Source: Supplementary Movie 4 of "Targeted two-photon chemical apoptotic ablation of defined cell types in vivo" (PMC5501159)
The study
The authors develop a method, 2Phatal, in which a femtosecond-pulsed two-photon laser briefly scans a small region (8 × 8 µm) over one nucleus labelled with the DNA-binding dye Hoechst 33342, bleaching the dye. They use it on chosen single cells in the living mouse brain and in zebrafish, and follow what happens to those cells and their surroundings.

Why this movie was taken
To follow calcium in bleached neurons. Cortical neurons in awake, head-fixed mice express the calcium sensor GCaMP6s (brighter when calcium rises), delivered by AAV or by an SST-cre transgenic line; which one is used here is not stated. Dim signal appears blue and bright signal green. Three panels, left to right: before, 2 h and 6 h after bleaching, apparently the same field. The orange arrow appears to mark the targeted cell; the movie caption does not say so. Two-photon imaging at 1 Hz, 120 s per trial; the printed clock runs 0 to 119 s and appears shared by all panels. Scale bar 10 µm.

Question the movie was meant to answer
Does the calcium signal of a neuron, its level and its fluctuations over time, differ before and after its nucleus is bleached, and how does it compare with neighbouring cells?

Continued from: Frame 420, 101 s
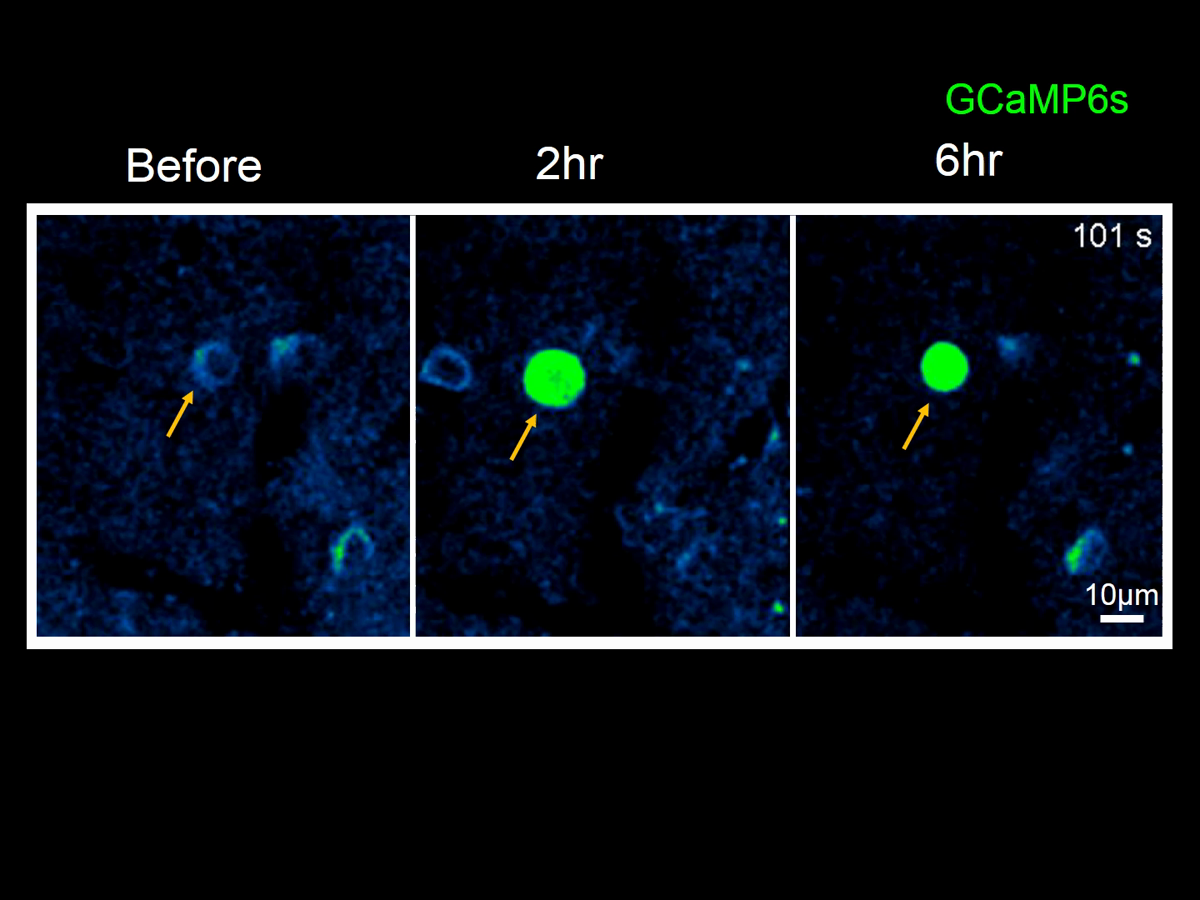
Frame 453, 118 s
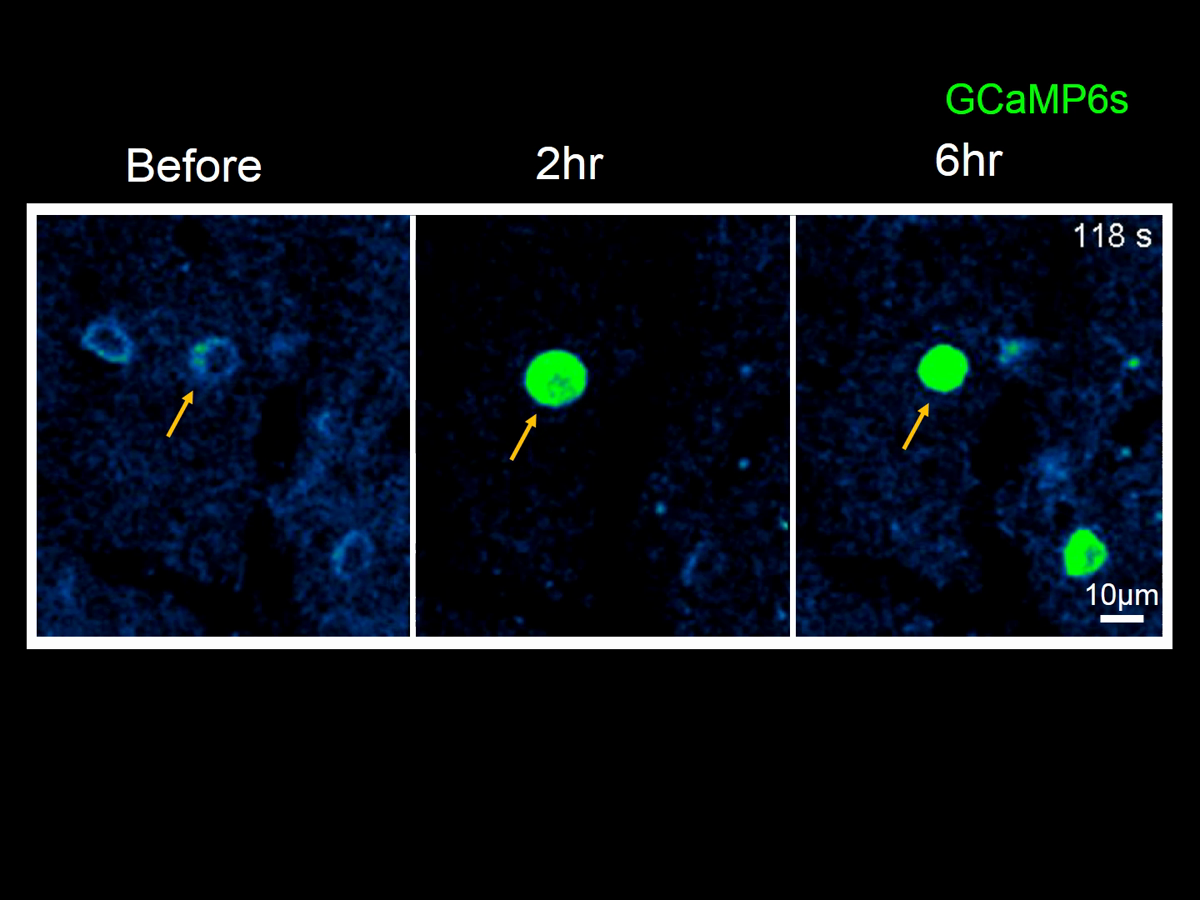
At 2 h, an untargeted neighbour now loads and clears calcium close to the bleached neuron. The cell between the vessel-side and across-vessel neurons flares at 103 s, its GCaMP6s ring brightest beside a dark nucleus, and is faint by 105 s; the vessel-side cell rises with it. The neuropil is dimming at that moment, so firing is likelier than focus. The far-side neuron leaves view by 103 s and faintly returns at 115 s with neurites, probably plane shifts. The target's outline distorts at 102 s and its dim patches only move.

At 6 h, the same middle cell flares at 104 and 112 s, fading after each. The across-vessel neuron strengthens by 104 s, fills at 112–113 s, exposes its nucleus at 115 s and nearly refills by 118 s, and the vessel-side cell joins at 112 s. A thin process, probably a dendrite, brightens with both flares, suggesting shared drive, though the target's outline stretches at 113 s, so movement may add.

Before bleaching, the vessel-side cell peaks repeatedly from 102 to 110 s, and the target around 110 s. Both dim by 113 s, and the far-side neuron's ring brightens by 118 s.

The bleached soma stays saturated at both times. Calcium control has probably failed in this cell alone, though saturation could hide fluctuations, and its death is not shown here.

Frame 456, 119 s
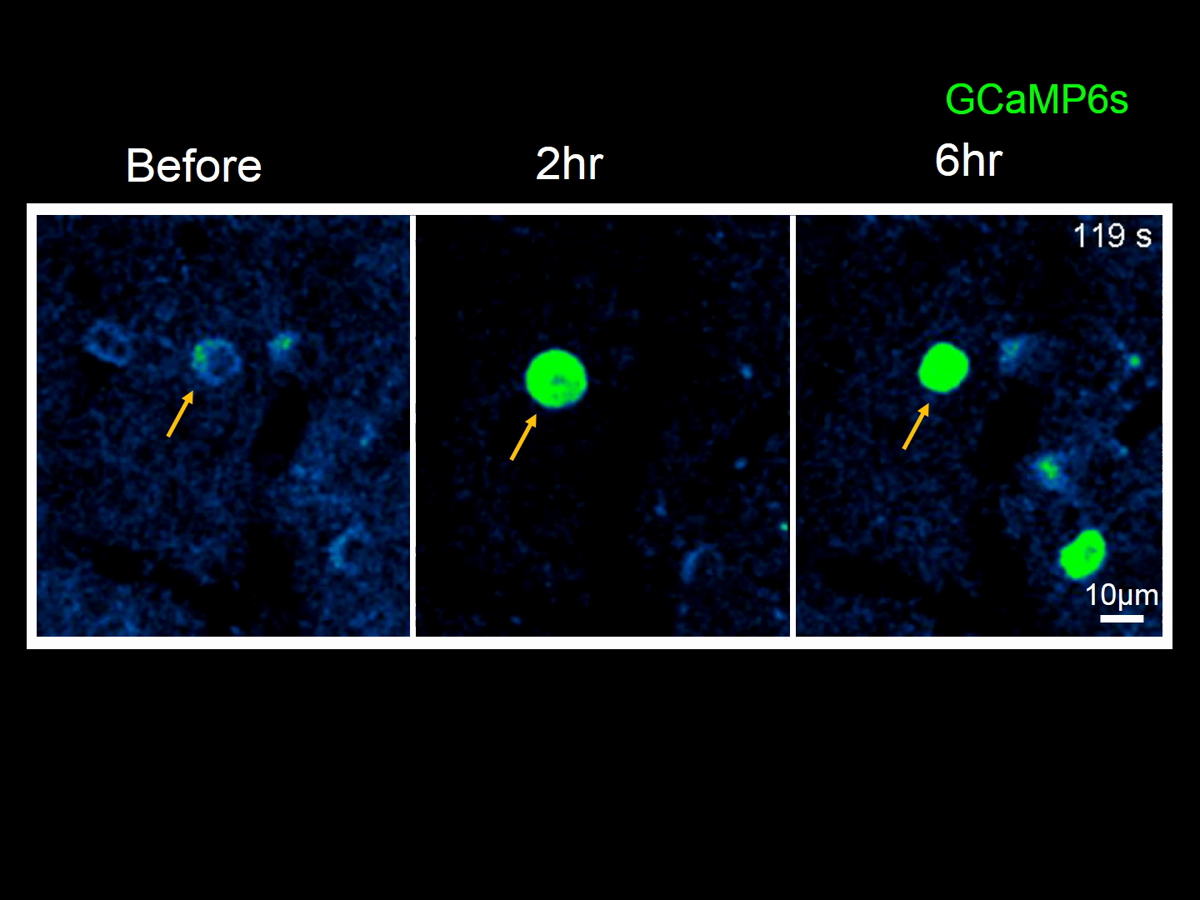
The bleached neuron ends both later recordings without clearing its calcium: its soma is still saturated at 2 h and 6 h, with only small dim patches at 2 h. Before bleaching, the same neuron ends as a ring with modest one-sided GCaMP6s signal around a dark nucleus, slightly stronger than a second earlier.

Its neighbours remain changeable. At 6 h the cell between the vessel-side and across-vessel neurons flares while the vessel-side cell dims slightly, and the across-vessel soma stays nearly filled, so separate firing is likely. Before bleaching, the vessel-side cap brightens as the far-side ring fades, but the vessel outline also changes, so movement probably contributes.

Between the recordings, then, the target went from brief, reversible calcium rises to a high signal with no visible recovery over two minutes, while neighbours kept cycling. Failed extrusion, membrane leak or store release could each explain this, and the movie cannot separate them. Nor does it show calcium between recordings, when the rise began, or the cell's eventual fate.

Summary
A healthy cortical neuron admits calcium when it spikes, then pumps it out or into stores, so GCaMP6s brightens and fades around a dark nucleus. Before bleaching, the target neuron did this repeatedly: its ring brightened at 11–13 s, 46 s, 63 s and 66 s, was brilliant at 70 s, rose again at 74 s and was weak by 76 s, peaked most strongly at 82–83 s and 87 s, and ended with only modest signal. At 2 h and 6 h after bleaching, the same neuron's soma stayed saturated from 0 to 119 s, with only small shifting dim patches at 2 h. Overload that its pumps and stores could not correct is the likeliest reading; failed extrusion, membrane leak and store release remain possible causes.

Neighbouring neurons kept loading and clearing calcium. The across-vessel neuron at 6 h filled by 32–36 s, was faint by 65–66 s, refilled at 68 s and was nearly filled at 119 s. At 2 h it rose and fell around 44 s and 75–76 s, and another neighbour flared at 103 s. Other neighbour changes, especially the far-side neuron coming into view, were probably plane shifts.

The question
The movie answers the level part clearly for this one neuron: its GCaMP6s signal is far higher at 2 h and 6 h than at any moment before, and higher than its neighbours almost throughout. Neuropil is dimmer in the later recordings, so a brighter display is an unlikely cause. It answers the fluctuation part only partly. The large rises and falls seen before bleaching (70–76 s, 82–90 s) have no visible counterpart afterward, but display saturation could hide fluctuations. Neighbours still cycle at both later times, so the sustained rise appears confined to the target. Raw intensity traces and more cells are needed. The movie does not show when the rise began or whether this cell dies; in the study's Thy1-YFP movie, targeted neurons break up over one to two days.

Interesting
The target's soma measures about 11 µm across when bright before bleaching, 13 µm at 2 h and 11 µm at 6 h. This could mean early swelling from ion and water entry, followed by shrinkage, as in apoptosis. I am moderately unsure, because glare and focus alter outlines, although the 6 h soma is just as saturated and no larger. Z-stacks with a calcium-independent cell fill would test it.

The sensor signal covers the nuclear region after bleaching, whereas the nucleus stayed darker than the cytoplasm even at the target's strongest earlier peaks. The nuclear envelope may have become leaky. Here alone the evidence is weak, since the across-vessel neuron also fills briefly, even before bleaching at 71 s. But in a companion movie of another treated cell, about 2 h after bleaching, a bright ring fills in over five minutes and stays filled, while an active control keeps a visible nucleus; its authors also suggest altered envelope permeability. Confidence is moderate. Unsaturated imaging with a separate nuclear-excluded red protein would test it.

The across-vessel neuron appears more active at 6 h than at 2 h or before. Its input may have changed, through behavioural state or loss of inhibition if the target was an SST cell. Confidence is low: one cell, with movement. Repeated recordings with behaviour tracking and sham-bleached controls, in identified cell types, would test it.

